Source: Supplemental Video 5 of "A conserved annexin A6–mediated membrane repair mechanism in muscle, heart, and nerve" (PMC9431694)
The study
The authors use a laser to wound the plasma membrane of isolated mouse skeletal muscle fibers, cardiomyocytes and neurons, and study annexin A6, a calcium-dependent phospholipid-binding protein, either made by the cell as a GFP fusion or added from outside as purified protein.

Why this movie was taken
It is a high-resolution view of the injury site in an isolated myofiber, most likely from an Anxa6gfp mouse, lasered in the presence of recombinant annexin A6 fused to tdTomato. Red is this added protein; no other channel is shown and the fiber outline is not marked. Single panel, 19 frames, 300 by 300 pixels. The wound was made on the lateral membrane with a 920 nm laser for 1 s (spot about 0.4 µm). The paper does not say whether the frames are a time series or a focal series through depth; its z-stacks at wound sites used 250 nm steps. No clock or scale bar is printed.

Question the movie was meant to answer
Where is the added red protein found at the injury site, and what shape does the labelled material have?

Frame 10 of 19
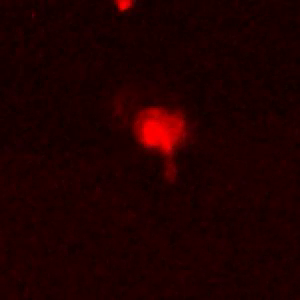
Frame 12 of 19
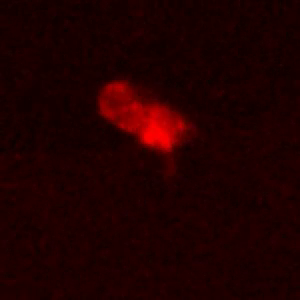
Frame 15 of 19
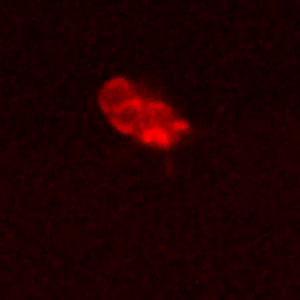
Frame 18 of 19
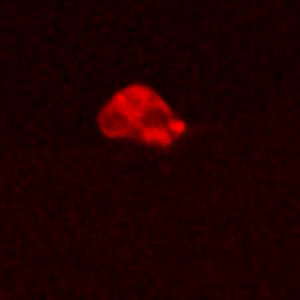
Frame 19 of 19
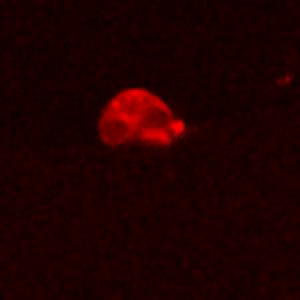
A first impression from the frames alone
The hollow compartments tilt down toward the fiber surface in one consistent direction, pivoting about the anchored core. In the frames, the chain of outer body and link compartment first points steeply away from the fiber (frame 11). It then lies at a shallower angle (12-15) and is nearly parallel to the fiber edge (16-17). By frame 19 the flank compartment sits at the level of the core's base. The core moves little throughout. The earlier notes treat the step at frame 12 and the withdrawal at frame 16 as separate events, but they share a direction. Inference: a tethered chain of soft blebs may be laid down on the sarcolemma by flow, gravity or adhesion, perhaps by annexin A6 bridging blebs to nearby membrane and so turning protruding blebs into a compact cap. Blebs stacked as a spiral in depth would look the same in a focal series.

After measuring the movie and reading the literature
Wound blebs shift and spread, not steadily tilt
In one movie of one laser-wounded mouse muscle fiber, hollow blebs coated with added annexin A6 change abruptly between frames and the lower side of the cluster reaches the fiber surface, but a joint downward swing is not shown, and the frames may be focal planes rather than time points.

What could not be tested comes first: this is one wound in one movie, without clock, z-step, membrane marker or a second example (0 of 4 other movies resolve such blebs). Whether frames are time or depth is inferred.

Added annexin A6 coats a bright core with large hollow blebs on its bath side. The first reader saw these tilt steadily onto the fiber, pivoting about the core. Part of this is there. The lower-left border reaches the fiber edge, falling in 41 of 48 measurement settings, the core hardly moves, and the centre of the labelled flank also shifts downward, from 56 to 41 degrees. But the upper border falls in only 2 of 48 settings and the mean elevation in 12 of 48. The outer hollow holds at 46-52 degrees through frames 12-15, and a dome stands over the low ring in 18-19. The cluster spreads; a joint swing is not shown. Individual bodies cannot be followed across frame 16, so a pivot of some of them is not excluded.

Depth is the likelier order. The stalk bead brightens and fades as if passing through focus, over 7.7 frames; the cap is already large in frame 1, unlike the labelled time-lapse; the legend does not call this movie time-lapse; and comparable cap images, Figure 2G and Supplemental Figure 2, are z-stacks. Against this, focus drift could imitate the bead, edge shifts occur in time-lapse too, and total red jumps from 300 to 390 at frame 10-11.

Static blebs alone fit poorly. Of 16 flank boxes, 14 change by more than 29% of their range in one frame, against 3 of 14 core and stalk boxes; 12-29% is the most a static body should show. The three core exceptions make this a tendency, not proof. Signal reversals do not discriminate, because the static end body reverses as often.

Settling by annexin bridging, gravity or flow is untested. The source paper already shows the blebs, with Figure 7C closely resembling frame 14, and its model draws blebs leaving. Condensing of cap membrane by annexin A6 was proposed in human myotubes (PMC7409186). What is left as new is only that the blebs of one wound rearrange between frames, probably because they are floppy. The directed tilt is best treated as depth mixed with movement.

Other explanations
1. Time-lapse with focus drift, blebs emerging and rearranging (about 28%). For: abrupt appearance at 10-11, total red 300 to 390; a switch from 8 s to 30 s intervals could fall there (inference). Against: bead profile; large cap in frame 1; no pre-injury frame.
2. Static blebs stacked at different depths (about 8%). For: gradual lower-boundary change; 3 of 10 core boxes also jump. Against: 14 of 16 flank boxes exceed the static limit, several by two- to threefold.
3. Directed settling of a tethered chain by annexin A6 bridging, flow or gravity, as first proposed (about 4%). For: lower boundary falls in 41 of 48 settings and flank centroid declines; annexin A6 has two cores able to bridge membranes. Against: upper boundary falls in 2 of 48, mean elevation in 12 of 48; outer hollow does not descend in 12-15. Cause untested: no adhesion, flow or gravity measurement is possible.
4. Whole-field drift or rotation: core within a few pixels, and edge nearly stable in 11-19; result survives a per-frame edge in most settings.

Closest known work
Nearest: PMC9431694 (source, opened): same blebs and near-identical image. Left over: only the frame-to-frame rearrangement, not described in the passages read.
PMC7409186 (opened at passages): AnxA6 in an extracellular cap of disorganized membrane in human myotubes; folding and bridging proposed to condense excess membrane. Same idea as the proposed mechanism; differs in using EM and GFP/endogenous protein, no tilting blebs in the passages read.
PMC8877144 (opened at passages): annexin cap outside the resealed sarcolemma; no pivoting blebs in the passages read.
PMC6037701 (opened at passages): ANXA6 folds artificial membrane patches; ANXA1/A2 bleb and fold them.
PMC5696365, PMC9800579, PMC4632591: abstract openings only.

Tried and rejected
Joint downward pivot: not supported (upper boundary falls in 2 of 48 settings). Tracking hollows through all frames: failed at 16-17. Reversals as evidence of motion: dropped, because the end body reverses equally. Scan-line tearing: ratio 0.97-1.09 at frames 10-12, nothing special. Cylinder curvature of the edge shift: quadratic only modestly better than linear (rss 34 vs 49; 205 vs 259). Linking debris to date frames or measure flow: too sparse. Metadata: only PNG frames. Repeat: none resolvable in s060, s057 (12), s062 (33), s058 (34).

